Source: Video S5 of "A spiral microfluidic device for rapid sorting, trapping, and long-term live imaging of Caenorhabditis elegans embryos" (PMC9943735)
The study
The authors build a transparent PDMS chip in which a spiral channel sorts C. elegans embryos from a mixed population and holds them in small side cavities, so that development can be filmed while the surrounding fluid is controlled.

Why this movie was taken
It belongs to the osmotic stress experiments. An embryo, most likely wild type (N2), held in a side cavity is perfused with NaCl solution (probably 500 mM; the caption does not say) at 2 µl/min for 22 h, then with M9 buffer. Imaging is transmitted light (bright-field), with no fluorescent marker. The dark lines around the animal are the cavity walls; the cavity is 15 µm wide at its narrowest and an embryo is about 30 µm in diameter. The film opens with a title card. Text printed in the frames gives the medium and time, and there is a running clock; the last frame reads t=28h, M9 buffer, with clock 06:00:23:25 +1 day, and how the two relate is unclear. No scale bar is seen in the frames checked.

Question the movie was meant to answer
How do the embryo's development and movement proceed in high-salt solution, and what happens, if anything, after the change to M9 buffer?

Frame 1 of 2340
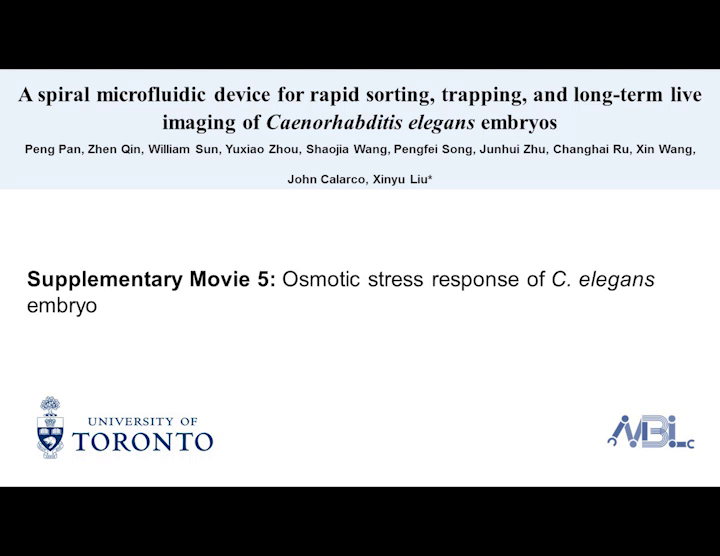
A C. elegans embryo is a nearly self-sufficient system. Its yolk fuels development inside a chitin-containing eggshell, beneath which a lipid-rich permeability barrier restricts the passage of water and solutes. In ordinary medium, cell division and gastrulation build the tissues, then contraction of epidermal actin lengthens the body into a folded worm. Body-wall muscle begins to twitch at about the two-fold stage, and the larva hatches roughly 14 h after fertilization at room temperature.

The experiment tests how well this system copes with a strong outward pull on its water. With the barrier intact, the embryo may develop and move almost normally in high salt. The harder moment is probably hatching, when the larva has only its own cuticle and epidermis against the salt and must limit water loss and accumulate osmolytes such as glycerol. In other work, C. elegans in 500 mM NaCl arrested just after hatching and became immobile, with insulin-like signalling turned down (PMC6279808), so such an arrest can be a regulated pause as well as damage. The later switch to M9 asks whether any arrest here is reversible.

This frame is only the title card, naming the osmotic stress response, so the embryo's stage, volume, movement and viability at the start cannot yet be judged.

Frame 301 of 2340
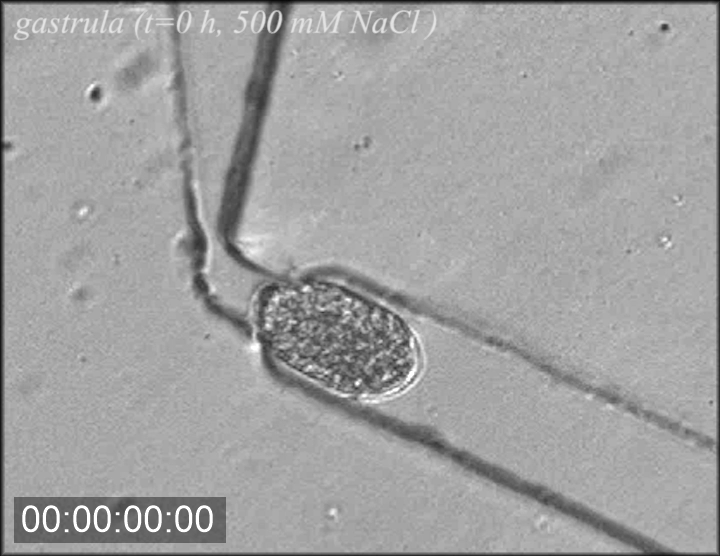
The embryo enters the salt challenge as a gastrula, according to the printed label, which also confirms 500 mM NaCl at t=0. It is still an ovoid mass with no fold or tail, as expected before epidermal elongation. Its dense granularity probably comes from yolk and lipid stores scattering light, and individual cells cannot be resolved. At this stage in other embryos, gut, mesoderm and germline precursors move inward, the gut cells by myosin-driven constriction of their outer surfaces. With no working muscle yet, lack of twitching would say nothing about salt damage.

The salt, roughly 1,000 mOsm, should draw water from any exposed cell, yet the embryo nearly fills its shell, leaving only a narrow crescent at the pole facing the cavity. This fits an intact permeability barrier, since a leaky embryo would be expected to shrink within minutes. But exposure may have only just begun, and such a gap can be normal perivitelline space, so lasting volume and later folding are the real tests.

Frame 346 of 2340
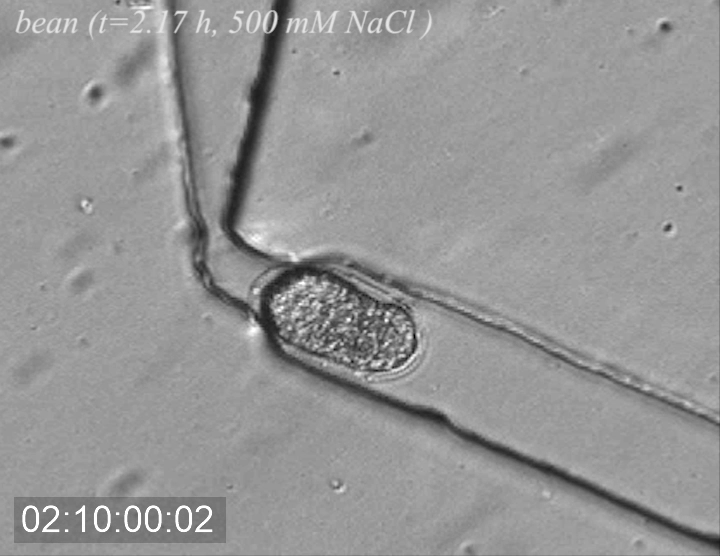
The embryo has gone from gastrula to bean stage in 2.17 h of high salt, so its cells are still dividing, moving or contracting in a coordinated way. An indentation now marks one long side, separating a broad end at the narrow neck of the cavity, probably the head, from a narrower, probably tail end. In other embryos this shape appears around ventral enclosure, when epidermal cells crawl from the dorsal side over neuroblasts and seal at the ventral midline. That sheet later transmits the actomyosin tension that lengthens the body. The transition itself falls in a jump in the recording, and the cells are not resolved here.

The body has drawn away from its shell at both poles and beside the indentation. Normal reshaping could explain this, as could modest water loss, and changed focus makes volume hard to judge. The organized shape argues against a gross barrier failure. The embryo holds still in the brief clip at t=0, as expected before muscle works.

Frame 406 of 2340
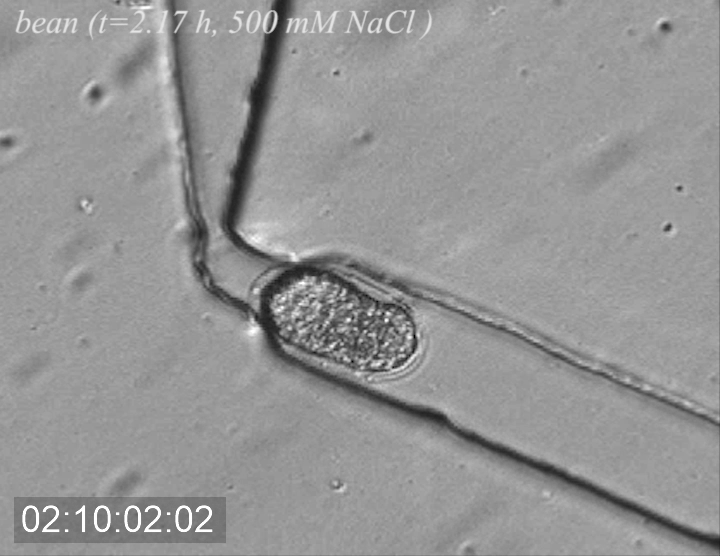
The bean-stage embryo does not visibly move or change shape over these 2 s, and its outline, indentation and inner granules all hold their places. Its muscle is probably not yet contracting: in other embryos, body-wall muscle cells at this stage are still moving into their four rows and assembling actin and myosin into sarcomeres, with twitching beginning one to two hours later. The stillness therefore cannot be read as salt-induced paralysis.

The epidermis may well be at work, but its cell crawling and actomyosin contraction reshape the body over minutes, too slowly to show in this clip. The unchanged gap between body and shell likewise rules out only a sudden collapse, since slow water loss would not show in 2 s. Elongation and the first twitches will be the better tests of whether salt disturbs epidermis or muscle.

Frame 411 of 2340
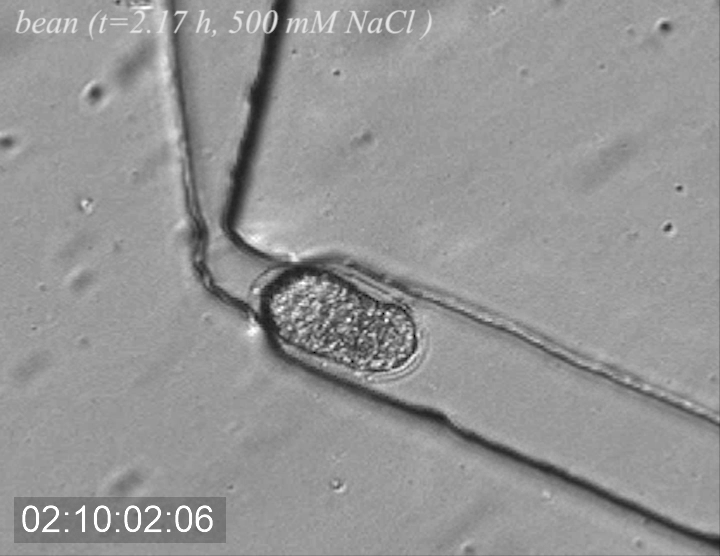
The bean-stage embryo does not visibly change: its indentation, its outline and the gap to its shell all stay the same. The clock advances only four counts in its last field, probably a fraction of a second. Over so short a time, even a healthy epidermis closing over the ventral side would move far too little to see, and slow water loss would be equally hidden. A muscle twitch is the only developmental movement fast enough to show, and none is expected before the body-wall muscle assembles its contractile apparatus. The stillness therefore adds nothing for or against salt damage.

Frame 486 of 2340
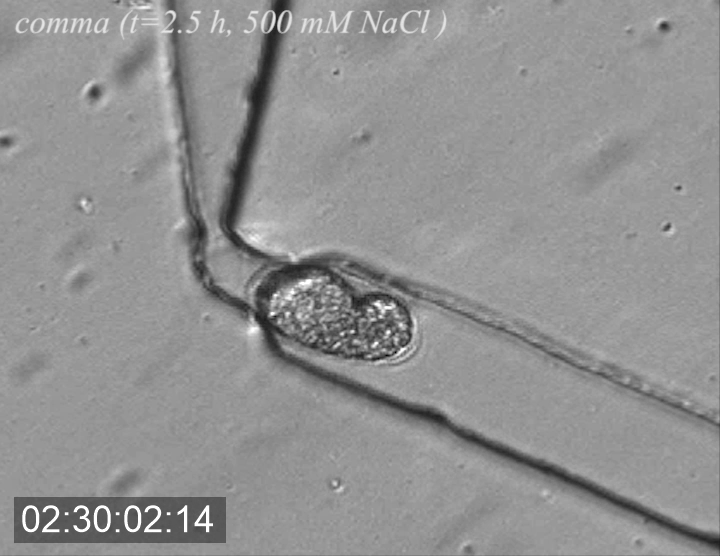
The embryo has begun to fold, passing from bean to comma stage in the 20 minutes between clips. Its shallow indentation is now a sharp cleft that sets off a small tail lobe from the broader head and trunk, strengthening the earlier head-tail assignment and marking the cleft as ventral.

In other embryos, the epidermis has by now sealed or nearly sealed ventrally. Myosin in the lateral epidermal cells, activated by Rho kinase, then tightens the body's circumference, while actin bundles in dorsal and ventral cells pass the tension around it. Squeezed internal tissue can yield only lengthwise, so the tail probably curls under inside the shell. That requires a sealed epidermis and internal pressure, which severe dehydration would undermine.

The timing is roughly that of untreated embryos, so salt has not visibly slowed this step. Within the 2 s clip the embryo holds still, as expected before twitching.

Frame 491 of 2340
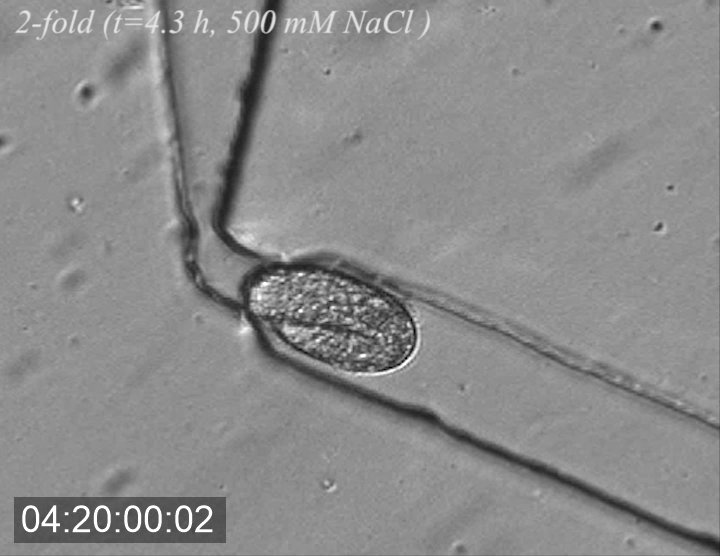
The embryo has roughly doubled its length by folding back on itself, so its epidermis is still generating and transmitting force after 4.3 h in high salt. The cleft has become a long crease between two body arms that join near the pole facing the cavity. The narrower arm is probably the tail, now reaching back toward the head. The crease lies near the opposite side from the earlier cleft, so the body has probably rolled, through early muscle twitches or because the whole egg turned. The roll itself falls in the recording gap.

The body again nearly fills its shell, which makes the earlier gaps look more like normal reshaping than progressive water loss. Comma to two-fold typically takes about an hour in untreated embryos. The 1 h 50 min here may mean mild slowing, cooler conditions or simply later sampling. This clip has barely begun, so it cannot yet show whether muscle is twitching.

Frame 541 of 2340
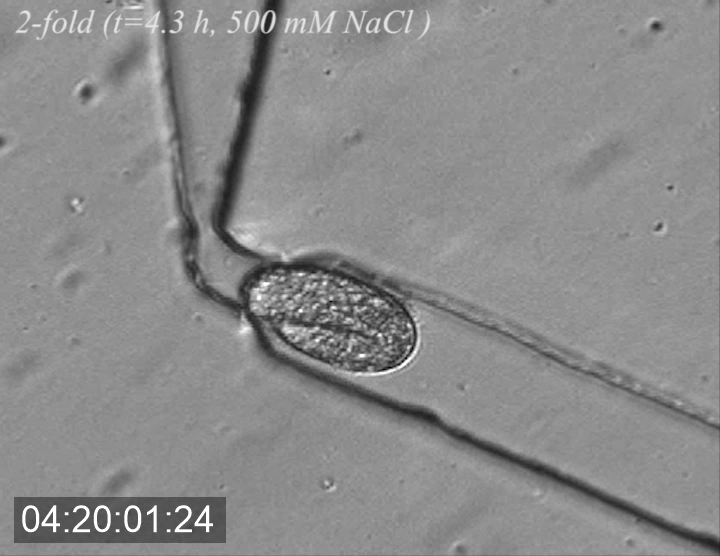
The two-fold embryo shows no clear twitch in this 2 s clip: the crease between its body arms, its outline and most granules hold their places, though one stretch of the wider arm near the neck pole creeps very slightly. That creep is too small and slow for an obvious contraction; a weak one, or epidermal reshaping, could produce it. This is the first near-stillness in the film that could matter, because in untreated embryos body-wall muscle starts contracting just before two-fold. An untreated embryo in the companion recording shifted its body visibly throughout a clip of a few seconds at its two-fold stage.

The contrast hints at muscle delayed or weakened by salt, but the two embryos may not be at exactly the same age, and early twitches vary, so so short a sample cannot settle it. It also gives no support to the idea that twitching caused the earlier roll, and turning of the whole egg remains just as possible.

Continued growth will be a better test. In other work, embryos with non-contracting muscle arrest at two-fold, because further elongation needs muscle to pull on the epidermis through hemidesmosome-like attachments and trigger remodelling of its junctions and actin. Reaching three-fold here would therefore imply working muscle, even if its twitches go unrecorded.

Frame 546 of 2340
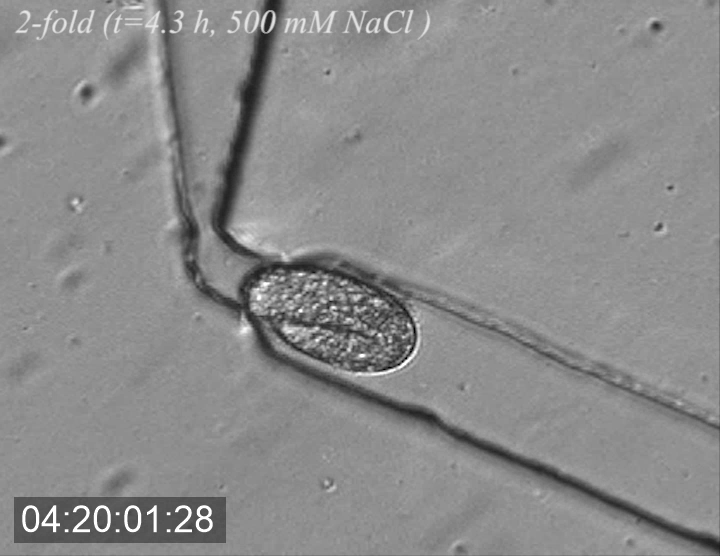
The two-fold embryo again shows no visible twitch: its crease, body arms and outline all hold their places while the clock's last field advances four counts, probably a fraction of a second. An early twitch needs a muscle cell to release calcium and its newly assembled sarcomeres to shorten, and at this stage such contractions are scattered and brief. So short an interval could easily fall between two of them, and it adds almost nothing to the case for or against salt-weakened muscle. Elongation driven by the epidermis is likewise too slow to register here.

The body still fills its shell, so there is no sudden water loss, but gradual loss would not show in this time.

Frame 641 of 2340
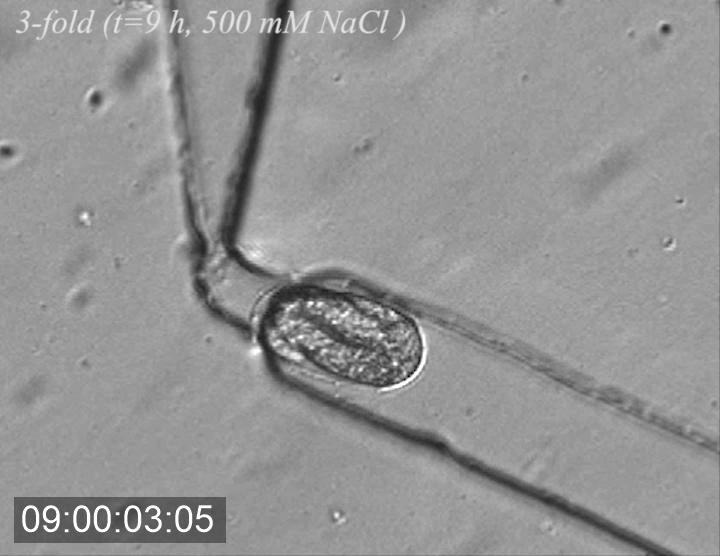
The embryo has passed the two-fold stage and its muscle now works: over about 3 s the folded body shifts inside a stationary shell, with the crease between its arms changing shape and the granules beside it rearranging. This is the film's first clear movement. Shifts within seconds are too fast for epidermal remodelling and fit body-wall muscle contraction, so the earlier stillness was not lasting paralysis.

The label gives three-fold at 9 h, and the narrower, more sharply separated arms agree, although elongation itself fell in the 4.7 h gap. Reaching this length supports working muscle-to-epidermis attachments, since embryos without contraction arrest at two-fold in other work.

A gap now separates body and shell at the neck pole and along one side. Slimmer, tighter folding could open it, but mild water loss is also possible. The movement argues against severe dehydration. An untreated embryo would probably be nearing hatching by now: the one in the companion recording was a free larva by 10.7 h after its gastrula clip. A delay cannot yet be judged.

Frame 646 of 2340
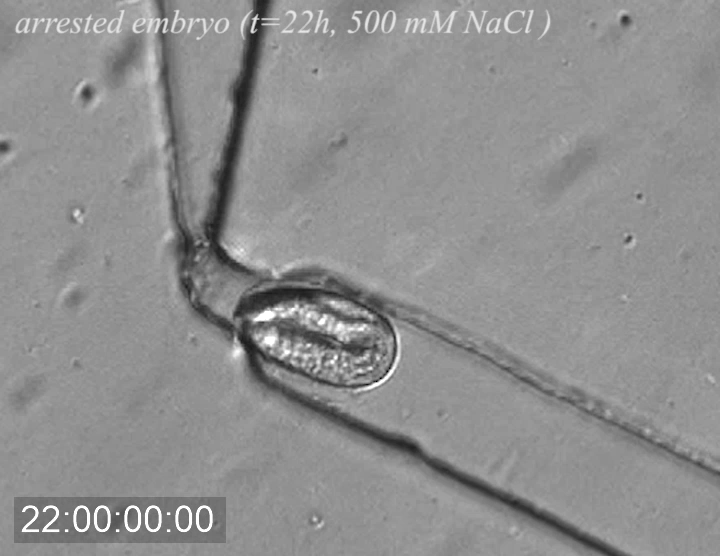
The embryo has failed to hatch: after 22 h in salt it is still coiled inside an intact-looking shell, and the label calls it arrested. It entered as a gastrula, so an untreated sibling would probably have hatched hours ago. The block therefore comes late, after the body plan was built and muscle had begun to move. This corrects my first note, which expected the crisis once the larva was outside its shell.

In other embryos, hatching depends on enzymes that weaken the shell and on vigorous movement. Salt may have stopped either, or halted development before them. The body arms now look more sharply separated, with wider spaces between them and brighter, coarser contents. Slow water loss through the permeability barrier could cause this, concentrating the cells and weakening muscle, but further elongation or changed focus could look similar.

The coiled form remains organized, with no obvious disintegration. This clip has only just begun, so dormancy, paralysis and death cannot yet be separated.

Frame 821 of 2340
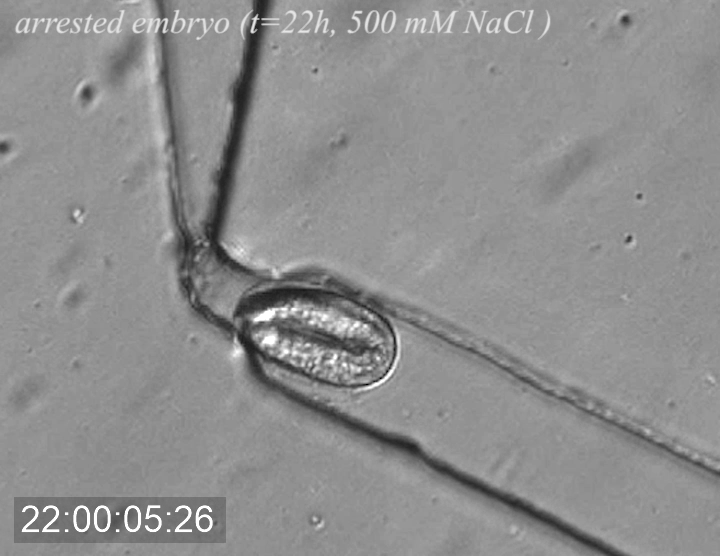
The arrested embryo is probably still alive and able to contract its muscle after 22 h in salt, but it moves only briefly. As the clip opens, the body arm beside the cavity wall shifts within a fraction of a second and then settles over about a second more: a dark crease along its far half disappears and the granules rearrange, while the shell stays put. Body-wall muscle works at this speed; osmotic shrinkage or drift of the egg would not alter one arm alone. The gradual settling makes a mere join in the recording unlikely.

For the remaining 5 s or so, the coil holds still. This fits salt-suppressed activity, perhaps through water loss, low energy or a protective slowdown, but it is weak evidence alone. In other work, untreated embryos have a less active phase in mid three-fold and pause rhythmically in the last hour before hatching, in cycles of 25–50 s driven by the quiescence neuron RIS (PMC9448323), so a rest of 5 s could be normal. Failure to hatch is the stronger sign of arrest. Since one of the wide spaces noted earlier closed within a second, it was probably posture and is weak evidence for dehydration. Recovery in M9 would show whether the suppression is reversible.

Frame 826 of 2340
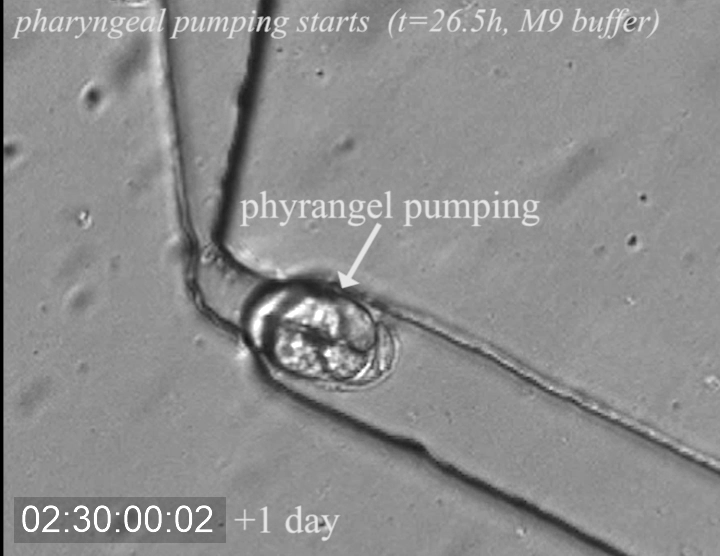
The arrest appears reversible: 4.5 h after the salt was replaced, the embryo has changed posture inside its shell, and the label says its pharynx has begun to pump. The long, straight crease has given way to tighter, curved folds, and thin arcs, perhaps a body loop or shell layers, now lie at the pole facing the cavity. Body-wall muscle probably made this rearrangement, but it happened during the recording gap.

M9 is far more dilute, so water probably re-entered and diluted the cells' ions and proteins, easing the brake on muscle and metabolism. The body shows no obvious swelling, though refolding makes volume hard to judge.

In other embryos, pumping begins shortly before hatching, when pharyngeal muscle fires calcium-driven action potentials and contracts radially to open its lumen. Its onset here would mean late maturation has resumed, or that a finished pharynx has been released from inhibition. This clip has barely begun, so pumping itself is not yet visible.

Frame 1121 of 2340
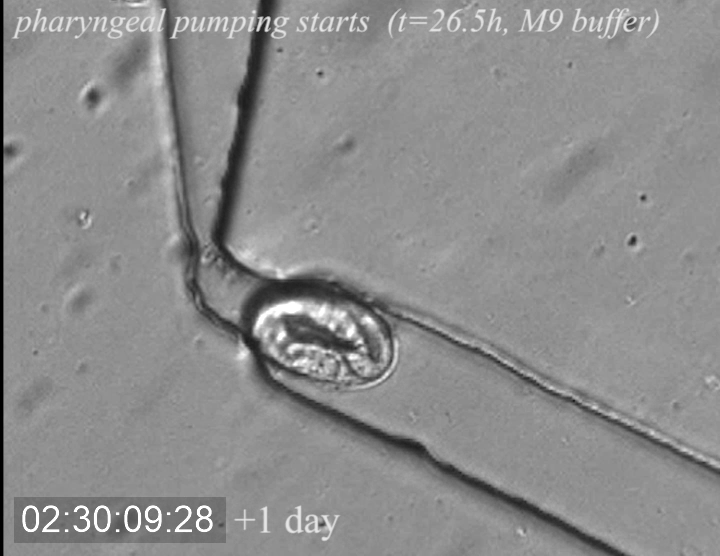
The embryo's body-wall muscle now works in repeated, coordinated bouts: it slides and refolds inside a stationary shell for nearly 3 s, pauses for about a second, refolds again over roughly the next 3 s, then slows almost to rest by the end. Under salt it managed only a shift within the first second, so this strengthens the case for reversible suppression. Motor neurons probably drive alternating dorsal and ventral contractions, which push the coil along the shell and use ATP that the salt-stressed animal may have lacked or conserved.

A smooth lobe beneath the arrow, probably the head, moves along the cavity wall and appears to curl around the pole facing the cavity. Its smoothness fits densely packed pharyngeal tissue, whereas the granular arms probably contain intestine with its light-scattering granules. The lumen's opening and closing cannot be resolved here, so pumping still rests on the label. As the body refills that pole, the inner arcs seen earlier disappear, making a body loop likelier than fixed shell layers.

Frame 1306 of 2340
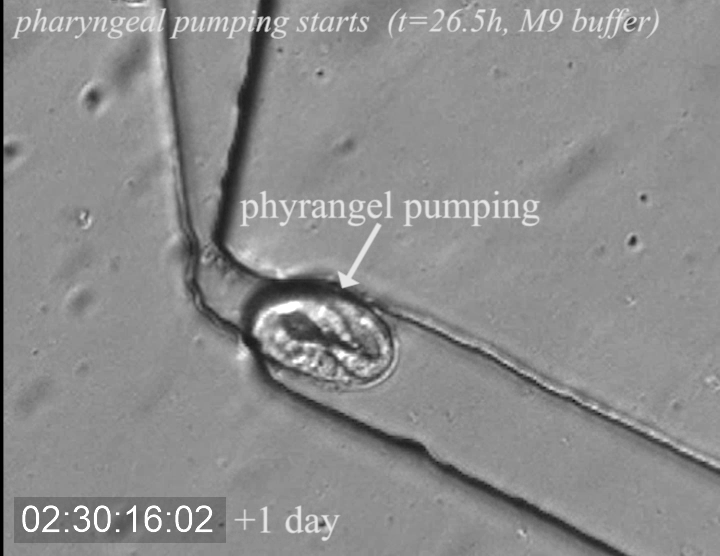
The embryo makes two small postural adjustments separated by a rest. A quick one comes within the first second and trails off over about 2 s; after roughly a second of stillness, another follows at about 5 s, then the body lies quiet again. Body-wall muscle probably drives the first: the space between the folds widens toward the neck pole and narrows toward the cavity pole, and the granular arms beside it rearrange inside a stationary shell. Together with the earlier bouts, this suggests that the recovered motor system alternates activity with rest. Untreated embryos do the same late in development, when the neuron RIS imposes rhythmic pauses (PMC9448323), so the rests need not mean lingering weakness.

The pharynx can be active during such a rest because its muscle is self-excitable and has its own small, nearly separate nervous system. The pumping arrow returns just before the second shift, over the smoother band along the cavity wall, which fits the earlier head assignment. That shift moves body folds as well as the band and does not repeat, so it cannot be read as a pump. Pumping therefore still rests on the label. The shell remains closed, so hatching has not begun.

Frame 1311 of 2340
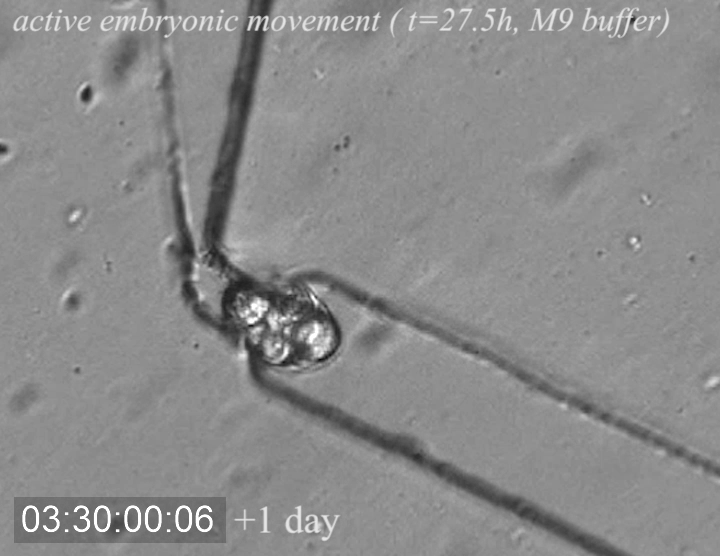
The embryo has refolded during the hour between clips, so its recovery in M9 is still allowing large changes of posture. Where two long arms lay side by side, about four rounded, bright profiles now crowd together, probably loops of one thin, coiled body seen partly end-on. Body-wall muscle could produce such tight bends, and the light-scattering contents are probably intestinal granules.

Muscle need not explain everything. The egg sits nearer the neck and looks shorter, so it has probably tilted or been pressed inward, perhaps by flow helped by the animal's pushing; the changed focus also makes its shape and volume hard to judge. Rounded profiles could instead reflect swelling or degeneration, but a smooth edge still encloses the cavity side and nothing visibly spills out, so neither rupture nor hatching is evident.

The label reports active movement, 5.5 h after the salt was removed. The profiles hold their places over this clip's opening fraction of a second, so that activity is not yet visible.

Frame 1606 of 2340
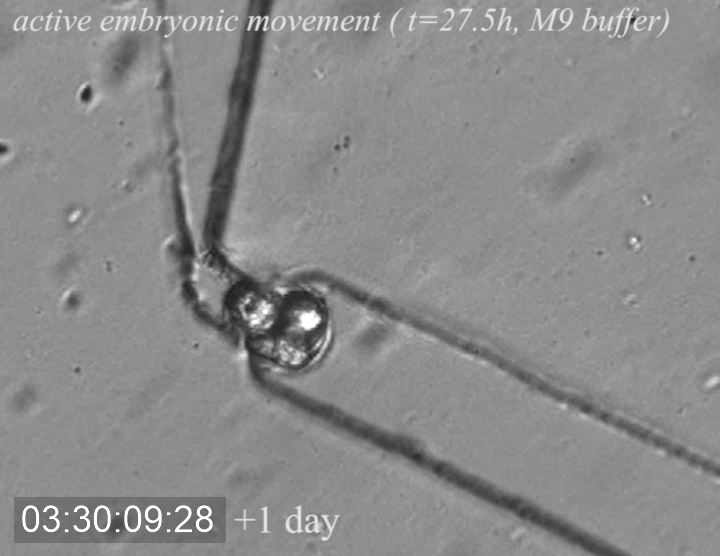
The recovered embryo's body-wall muscle keeps its coiled body moving through nearly all of these 10 s, with none of the long rests seen earlier in M9. The rounded profiles change shape and content from one second to the next. The one at the neck turns from granular to a clear ring by about 3 s, then grows granular again in the second half, as if different stretches of body were sliding through the same bend. That makes swelling or degeneration, which I left open last time, unlikely: these are loops of a living animal. Alternating dorsal and ventral contractions probably drive the sliding.

Thin arcs, probably the shell, still enclose the cavity side, so the embryo has not hatched there. Their outer edge draws slightly toward the neck, whereas earlier bouts left the shell still. The embryo may be rolling the egg or bending a shell that enzymes have begun to soften. Either would fit preparation for hatching, but the movement alone cannot show that the shell is weakening.

